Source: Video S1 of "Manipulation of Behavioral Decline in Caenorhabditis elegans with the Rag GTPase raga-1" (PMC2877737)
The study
The authors film individual worms swimming in liquid at several ages across adult life, measure the timing and body postures of swimming by image analysis, and compare wild-type animals with animals carrying genetic changes.

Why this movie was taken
It is the young wild-type example. It shows one N2 (Bristol) adult on day 1 of adulthood, untreated, placed singly in about 3 ml of liquid NGM (without cholesterol or agar) on a standard NGM plate. There is one panel and no fluorescent marker is described; the worm appears dark on a grey background. Assay recordings were 30 s long at 30 frames per second; this file has 151 frames, so it is probably an excerpt (about 5 s if every frame was kept, which is not stated). No clock or scale bar is visible in the two frames seen. In the paper's analysis, the body midline was reduced to 13 points and the angles along it measured.

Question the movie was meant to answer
How does a young wild-type adult move in liquid, in what postures, with what timing and how regularly?

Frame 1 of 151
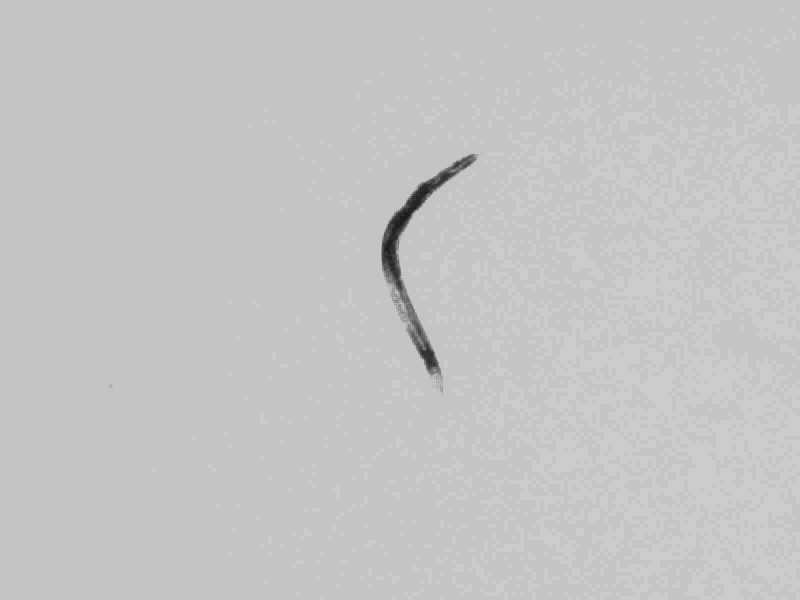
A young adult worm in liquid swims by bending its whole body alternately to the dorsal and ventral sides. In C. elegans generally, 95 body wall muscle cells lie in four longitudinal strips beneath an elastic cuticle, which works against pressurised body fluid as a skeleton. Cholinergic motor neurons excite muscle on one side while GABAergic neurons relax the opposite side. Stretch feedback helps carry each bend from head to tail. In water, where resistance is low, other work finds shallow C-shaped bends at roughly 2 per second, slower and more S-shaped on agar. The recording tests how fast, how deep and how regular this cycle is before ageing affects nerve or muscle.

Here the worm holds one open C, with a single bend sharpest near midbody and nearly straight ends. Muscle on the concave side is therefore probably shortened and the opposite side stretched, although one frame cannot show whether the bend is deepening or relaxing. Dense body contents, probably intestine with its granules, darken much of the trunk. The paler, tapered end with a clear tip is either the transparent pharyngeal part of the head or the tail beyond the intestine, and neither head and tail nor dorsal and ventral sides can be assigned from one frame.

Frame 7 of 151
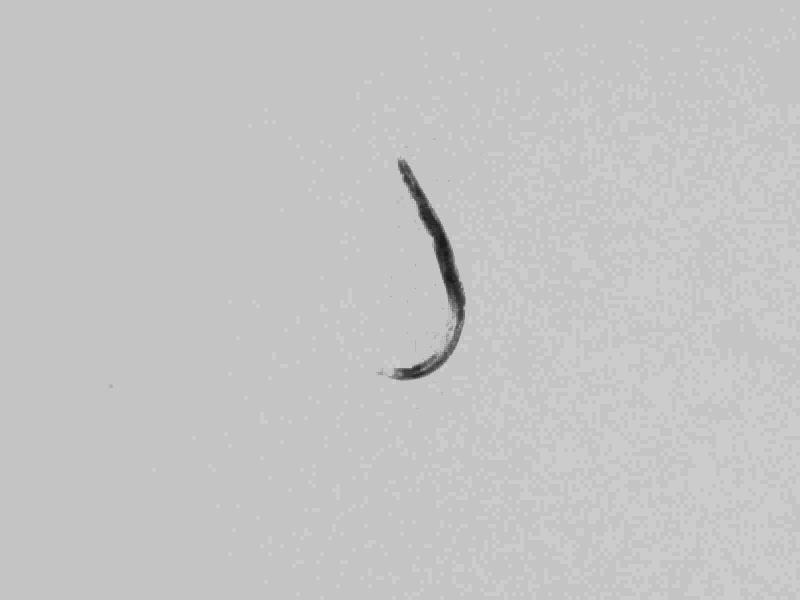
The worm reverses its bend by sending an opposite curve along the body rather than flipping all segments together. The pale, tapered end curls to the other side first, while the original midbody bend shifts toward the blunter end, flattens and disappears. The body therefore passes briefly through a shallow S before forming a J, with strong curvature in the tapered half and the rest nearly straight. Muscle on the newly concave side is probably contracting segment by segment as its opposite strip relaxes.

At 30 frames per second, these six intervals last 0.2 s and cover roughly a third of a cycle, consistent with swimming at a little under 2 Hz.

Forward waves start at the head, and wild-type worms spend only about 1–2% of swimming time in reverse (PMC4102393). The tapered end is therefore probably the head, its tip clear because the pharynx lacks dark gut granules, and B-type rather than A-type motor neurons probably carry the wave. The fine-looking tip still leaves a tail, and backward swimming, possible.

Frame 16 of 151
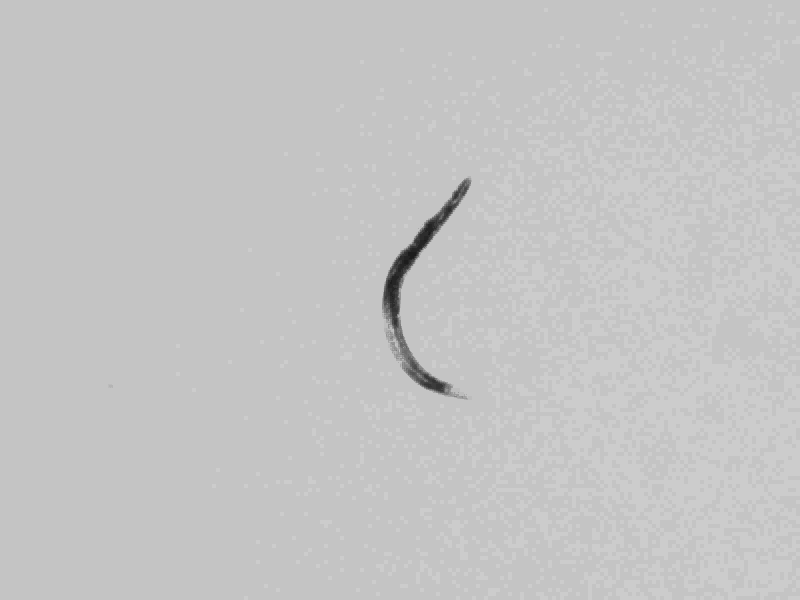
The worm carries its bend through to the blunt end and launches the opposite one, so it has now bent fully to both sides. From the J, curvature spreads into the trunk to make a broad C. The tapered half then straightens while the bend persists nearer the blunt end, and an S forms before the reverse C. The C changes little at first, whereas most of the reversal takes about four frames (0.13 s). Opposing muscle probably takes over in sequence as the previously shortened strip relaxes, with the stretched cuticle perhaps helping recoil. This lag between segments makes the stroke non-reciprocal, which helps produce thrust where viscosity matters.

The worm is bent to the same side as in frame 1, but its tapered half is still curved, whereas in frame 1 it had already straightened. The cycle is therefore not quite complete after 15 frames (0.5 s if every frame was kept), and the rate is probably a little below 2 Hz.

Both bends travelled from the tapered end. That sustained direction fits forward swimming with this end as the head.

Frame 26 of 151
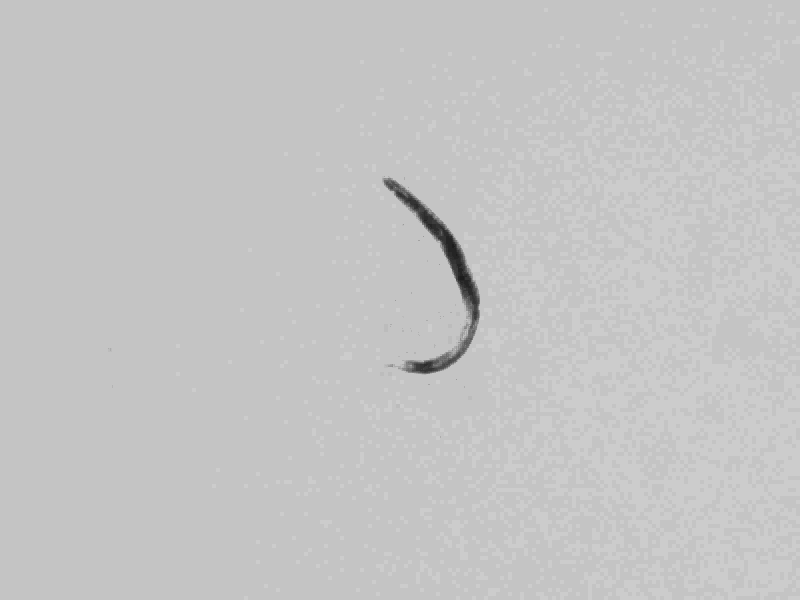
The worm repeats its reversal with the same order of events, which suggests that its motor circuit is running a stable rhythm. The tapered half straightens first while the bend deepens toward the blunt half. A shallow S follows, then a J, and curvature is now spreading into the trunk to build the opposite C. The J recurs about 18 frames after the one at frame 7, or 0.6 s if every frame was kept, so the rate is nearer 1.7 Hz.

The change of bending side crosses the body in about 5–6 frames, roughly a third of a cycle. Only about half a wave therefore fits along the worm, so single C and J bends predominate and the S is brief. Proprioceptive coupling between neighbouring motor neurons probably sets this lag, as other work shows for forward waves.

The worm mostly swings sideways. Over its first full cycle it advances only about a tenth of a body length, toward the tapered end relative to a still speck in the liquid. A wave starting at the end that leads is what forward swimming with the head there would produce.

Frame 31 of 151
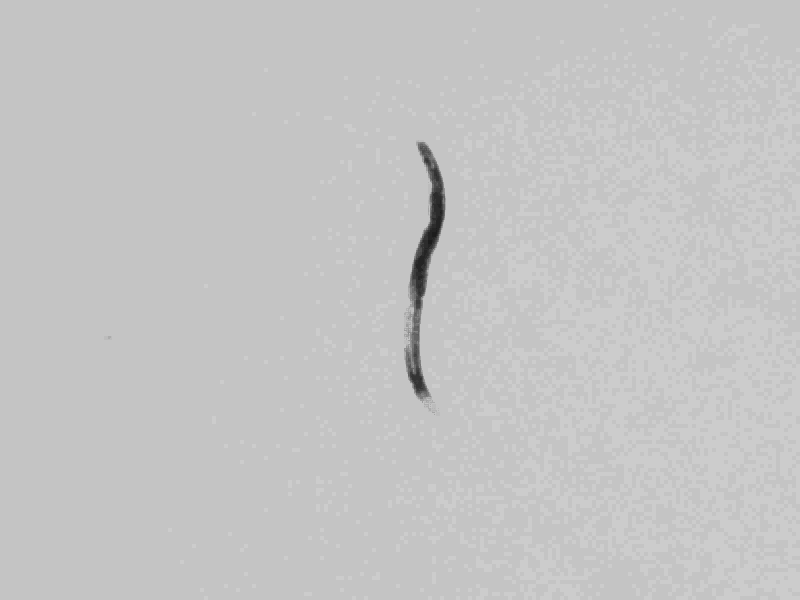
The worm now begins the opposite half-stroke, and the tapered half again leads. The J first rounds into a C with little change over one frame. Then, in about four frames (0.13 s if every frame was kept), the tapered half uncurls, the old bend moves into the blunt half, and a shallow S forms. The tapered half has passed straight and curves slightly the other way, while the blunt third keeps the old bend.

Elastic recoil of the cuticle could help straighten the body, but bending past straight probably needs contraction of the opposite muscle. Dorsal and ventral strips are therefore probably dominant in different regions at once, which a single whole-body switch could not explain.

The reverse C has not yet formed 15 frames after frame 16, as expected of a cycle of about 18 frames. The wave still starts at the tapered end, so forward swimming remains the likelier reading.

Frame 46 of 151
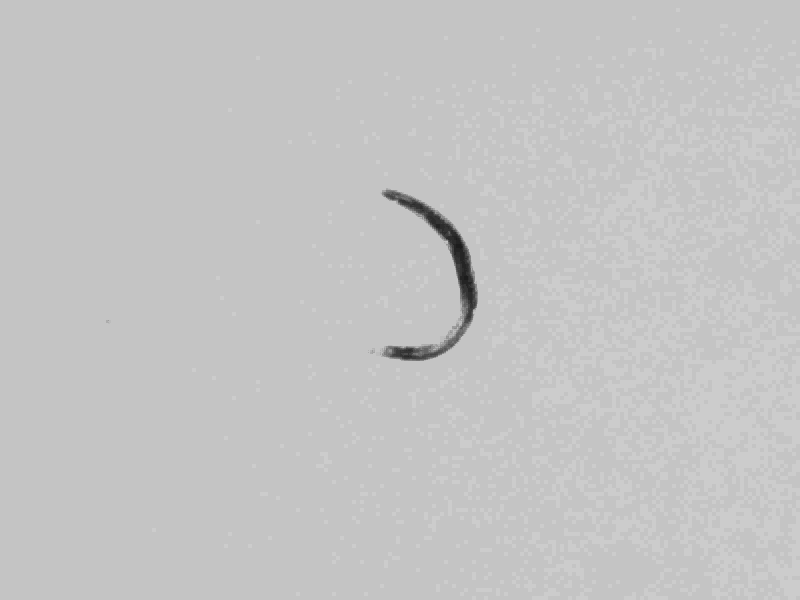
The worm completes a bend to one side and builds the opposite one, using the same tapered-end-first order. It rounds the S into a deep curve within two frames, then straightens the tapered half while a sharp bend persists near midbody. By about three frames later (0.1 s if every frame was kept), that half has crossed to the other side. The blunt half loses the old curve only afterwards, giving S, J and finally this broad C. Relaxation and contraction of opposing muscle strips probably pass along the body with a steady lag.

The sharp midbody bend, near frame 36, resembles frame 1. Two cycles therefore take roughly 35 frames, or about 1.7 Hz, slightly slower than my first estimate.

The present C turns through roughly 150°, deeper than the curves on the other side, which reached only about 110–120°. This may reflect uneven dorsal and ventral drive, or ordinary variation between strokes. Bends still start at the tapered end, as expected if it is the head of a forward swimmer.

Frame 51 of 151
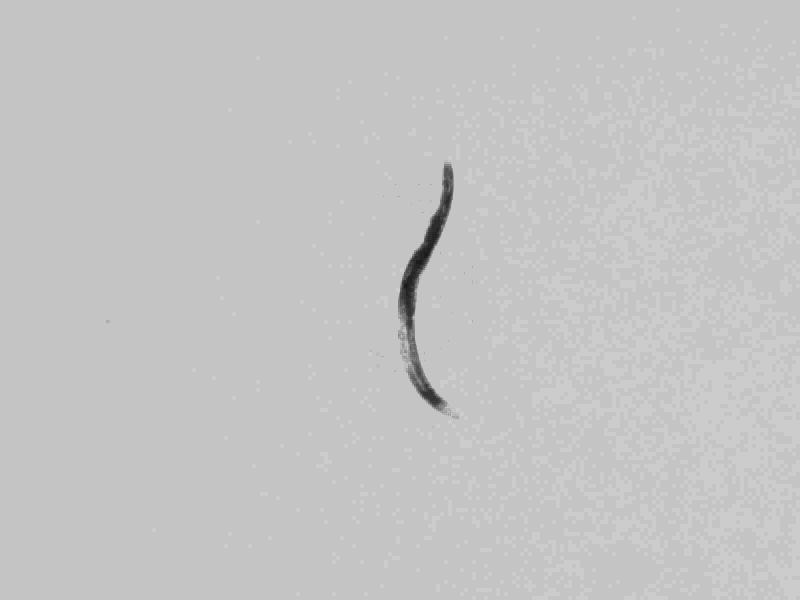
The worm begins its next reversal by unbending the deep C from the tapered end. That half swings outward and is nearly straight by frame 48, while the blunt half keeps the old curve. The tapered tip then bends to the other side, and the point where curvature changes sign travels up the trunk. By now the new bend occupies about two thirds of the body, leaving only a weak remnant of the old one near the blunt end. Motor neurons probably transfer drive to the opposite muscle strip region by region.

The takeover spans only about three frames (0.1 s if every frame was kept). However, the change of side since the S at frame 31 suggests a cycle of about 19 frames (1.6 Hz): the rhythm keeps its order while its period varies.

Since wild-type reversals in liquid are usually brief, this sustained direction favours forward swimming. The pale tip would then be the transparent head.

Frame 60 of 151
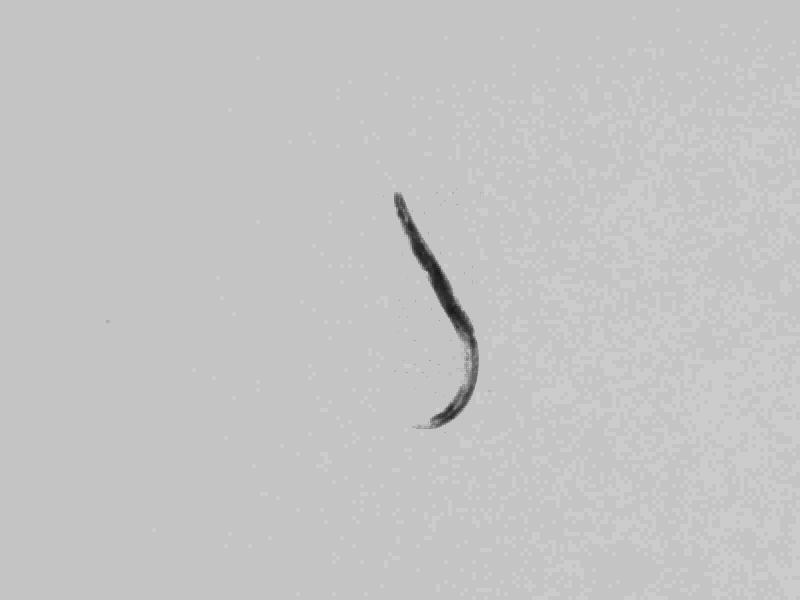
The worm completes another bend and starts the opposite one, again led by the tapered end. The S rounds into an open C within two frames, and the bend then sharpens near midbody as the tapered half straightens. By frame 57 that half has crossed over while the blunt half still holds the old curve. The blunt half straightens next, leaving this J.

The fine tip curls in the direction it sweeps instead of trailing behind. Fluid drag alone would make it trail, so muscle near this end is probably contracting actively, beginning a driven wave.

The sharp midbody bend recurs 19 frames after frame 36, supporting the longer recent cycle. Averaged from the J at frame 7, three cycles take about 53 frames, or 1.7 Hz if every frame was kept. The motor circuit therefore preserves its sequence more tightly than its period.

A clear tip beyond dark contents fits either a tail without intestine or a head with a transparent pharynx. An actively bending, wave-starting end favours the head.

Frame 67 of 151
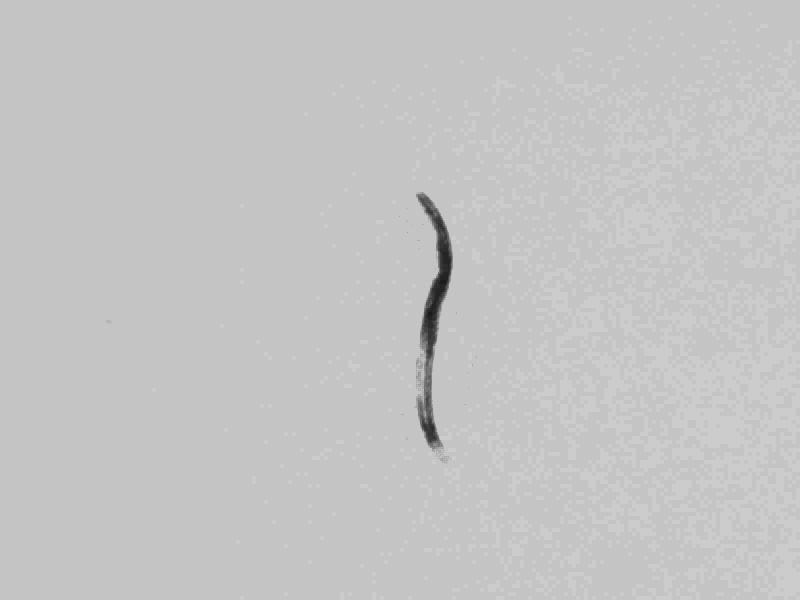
The worm repeats the reversal in the same order, with a slow hold and then a fast takeover. From the J, curvature spreads into the blunt half and builds a broad C of roughly 135–140° by frame 63, while the tapered tip is already uncurling. The tapered half then swings out to nearly straight within two frames (0.07 s if every frame was kept) and bends the other way by frame 67, while the blunt half keeps the old curve. Muscle near the tip probably switches sides while muscle farther along is still shortening.

This S matches frame 31's closely, so two cycles took about 36 frames, or 1.7 Hz, agreeing with the average from the Js.

A pale patch beside the dark contents, perhaps a gonad arm, goes from the concave to the convex side as the tapered half reverses. The worm is therefore bending both ways without rolling, as expected of alternating dorsal and ventral muscle drive. The tapered end still leads, as the head does in forward swimming.

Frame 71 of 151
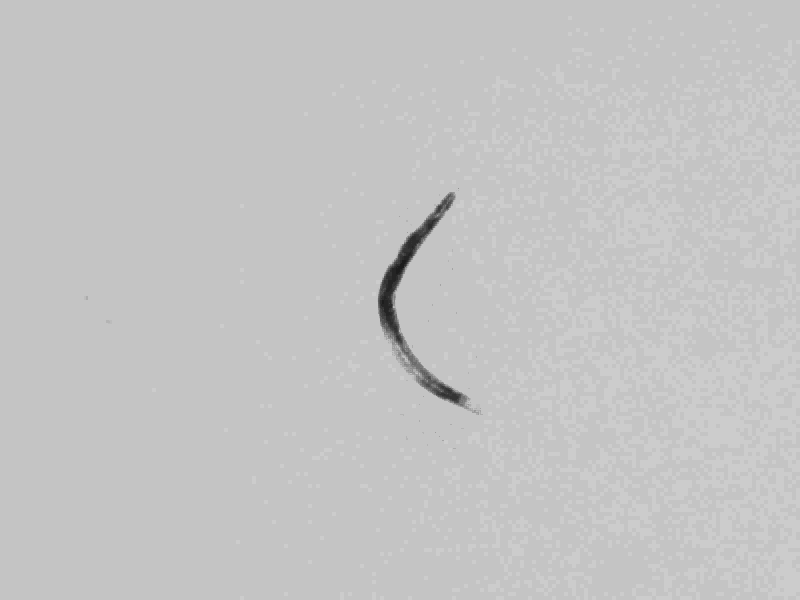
The worm carries the new bend through to its blunt end and completes the reversal, then pauses near the top of the stroke. By frame 69 the tapered half has curved strongly while only a slight hook of the old bend remains near the blunt end. By frame 70 that hook has straightened, about 0.1 s after the S if every frame was kept. Posture then barely changes, except that curvature near the tapered tip eases slightly. Opposing muscle there is perhaps already being recruited for the next stroke.

This open C turns through about 100°, against roughly 140–155° at frames 63 and 46 on the other side. Its recurrence makes uneven dorsal and ventral drive likelier than I first allowed, although this bend may still sharpen.

The blunt end, now straight, shows a paler core between two darker rows. This could be a pharynx, but an intestinal lumen running into the tail would look similar, so it does not outweigh the wave direction.

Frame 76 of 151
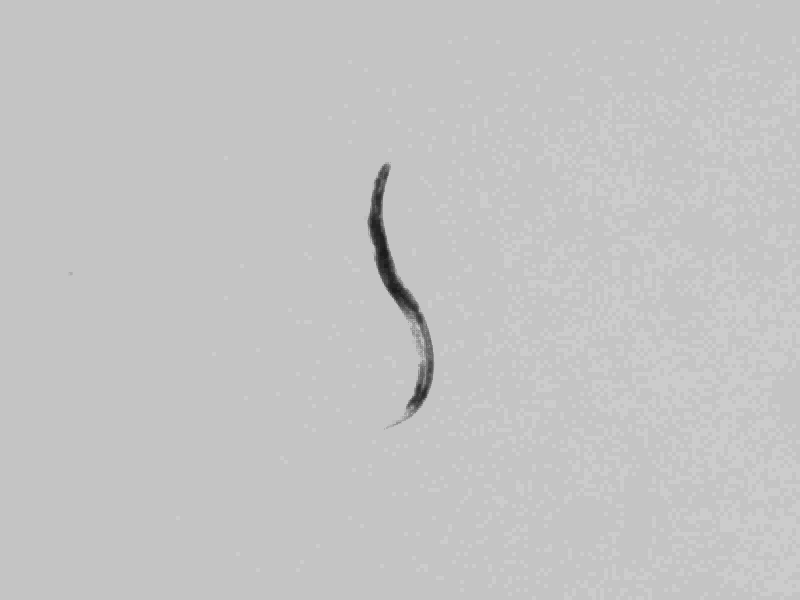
The worm starts its next half-stroke from the tapered end. That half straightens within one to two frames, and its clear tip is already turning the other way while the trunk keeps the old bend. The new curve then moves trunkward and fills the tapered half, while the blunt half slowly opens, leaving an S by five frames (0.17 s if every frame was kept). Opposing muscle is probably being recruited first near the tip, with the blunt half still under the previous drive.

The open C did not deepen before the reversal. Its curvature only concentrated near midbody as the tapered half straightened, so this side remained shallower than the broad bends at frames 46 and 63. That strengthens the case for uneven dorsal and ventral bending, though it cannot separate nerve drive from body mechanics.

The sharp midbody bend recurs about 18 frames after frame 55, near the 1.7 Hz average. The tip again looks very fine, but a transparent head can look this way when only one shaded edge shows, so its fineness does not argue for a tail.

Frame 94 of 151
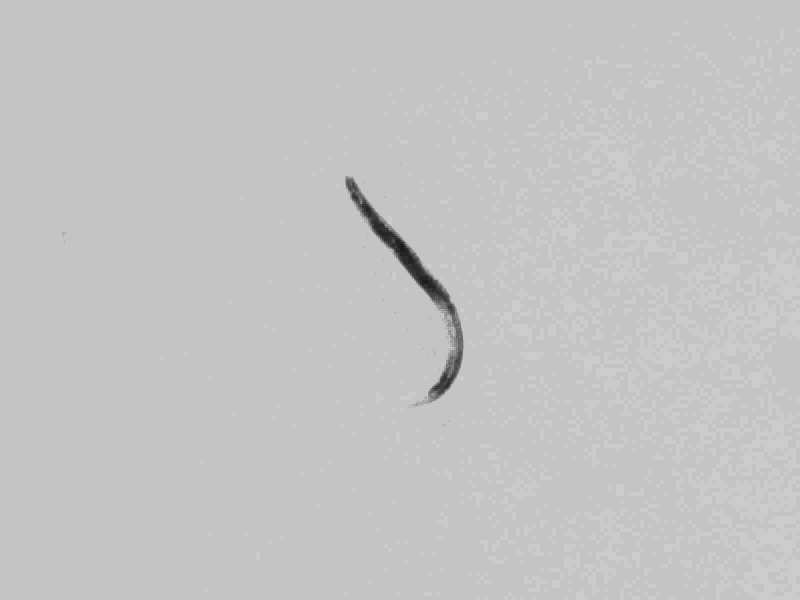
The worm completes one full cycle, and its motor circuit gives the two sides nearly equal time. The S rounds into a deep bend by frame 79. The tapered half then uncurls while curvature moves into the blunt half, and by frame 85 a mirror-image S has formed. The opposite C follows at frame 88, and by frame 94 the original J-like bend is returning. Each half-stroke takes about 8–9 frames (roughly 0.28 s if every frame was kept).

The blunt end changes sides about four to five frames after the tapered half, so opposing muscle strips are probably recruited with a similar lag.

The two bends turn through about 125° and 110°, less unequal than before. This weakens my case for a fixed dorsal–ventral bias, although brief peaks may fall between the frames sampled.

This J comes 34 frames after frame 60's, two cycles at nearly 1.8 Hz, so the slower cycles around frames 31–55 look like ordinary variation rather than lasting slowing. The wave still starts at the tapered end, consistent with forward swimming.

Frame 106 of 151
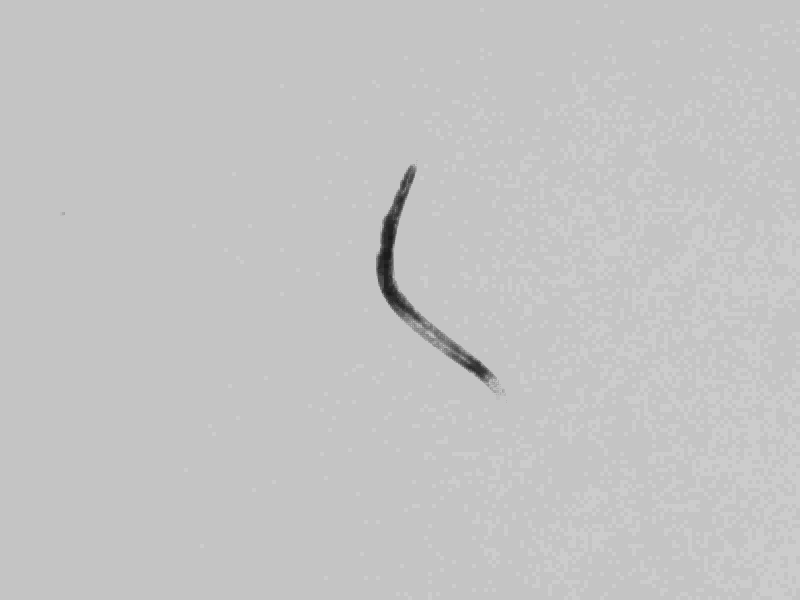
The worm carries the J into a full bend and reverses it, ending near the top of the opposite stroke. Its motor circuit is therefore still keeping the same sequence and pace about six cycles on. Curvature spreads into the blunt half by frame 98 while the tapered half already uncurls. That half is nearly straight by frame 100 and curved the other way by 102, when the blunt end still holds the old bend. Opposing muscle strips are probably still taking over with a lag of roughly five frames.

The cycle has kept to about 17 frames: since the reversal near frame 67, two cycles ran in about 34 frames, nearly 1.8 Hz if every frame was kept.

The two bends turn through about 140° and only 85°, the same side again being shallower. That restores the case for a modest dorsal–ventral bias, from nerve drive or body mechanics.

At frame 100 the clear tip already points into its sweep, supporting active drive there rather than fluid drag, as expected of a head that starts each wave.

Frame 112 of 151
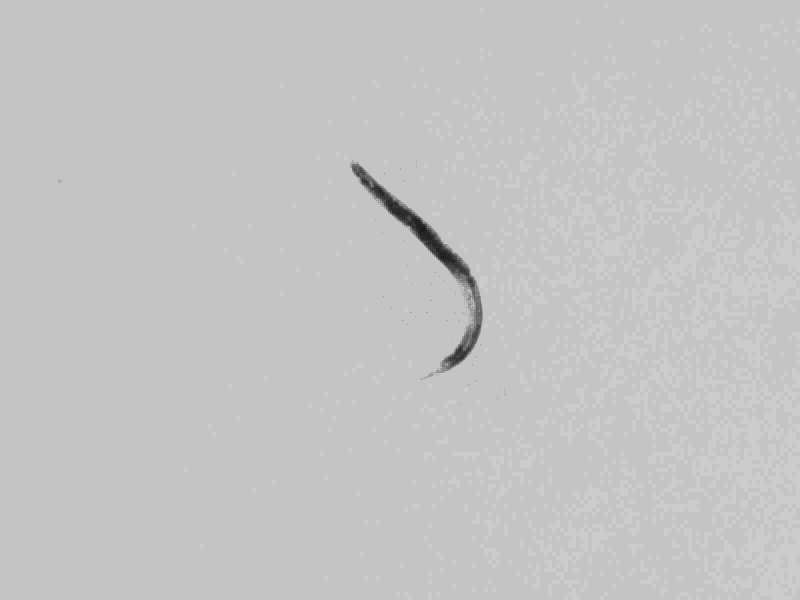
The worm drives another reversal from its tapered end toward its blunt end. The tip turns first, within one frame, and the new bend fills the tapered half by frame 109. The blunt end barely swings until then, but its old curve is almost gone by frame 111, leaving this J. The takeover lasts about six frames (0.2 s if every frame was kept), a third of a cycle. Opposing muscle is therefore probably still recruited in sequence, with the last segments relaxing as the wave reaches them.

This J comes about 17 frames after the comparable one near frame 94. Six cycles since frame 7 span roughly 105 frames, or 1.7 Hz, so the young worm shows no sustained slowing over this excerpt.

The dark contents end well short of the clear tip. That fits a transparent pharynx ahead of the intestine as well as a tail behind it, and so long a bout of backward swimming would be unusual in wild type.

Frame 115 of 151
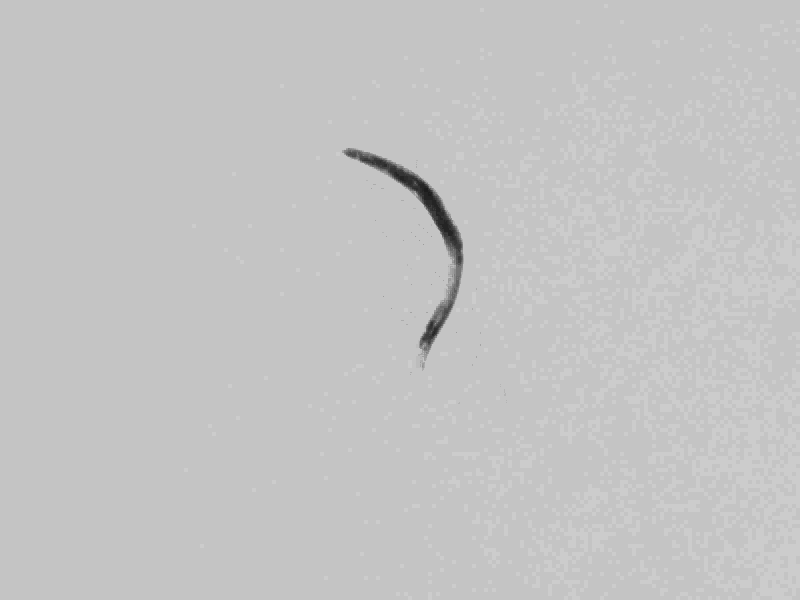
The worm passes its bend into the blunt half while the tapered end already starts the next stroke. The fine tip turns to the other side within one frame, then leads the sweep. Over the next two frames the blunt half rounds into the old bend and the tapered half loses about half of its curvature, leaving the bend centred on the trunk. Muscle in the blunt half is therefore probably still shortening on the side that the tapered half is releasing.

This bend turns through only about 120°, against roughly 125–155° for earlier bends on the same side. Stroke depth varies from cycle to cycle, so any dorsal–ventral bias is not constant.

The tapered half was opening in the same way near frames 98–99, so this cycle took 16–17 frames, about 1.8 Hz if every frame was kept.

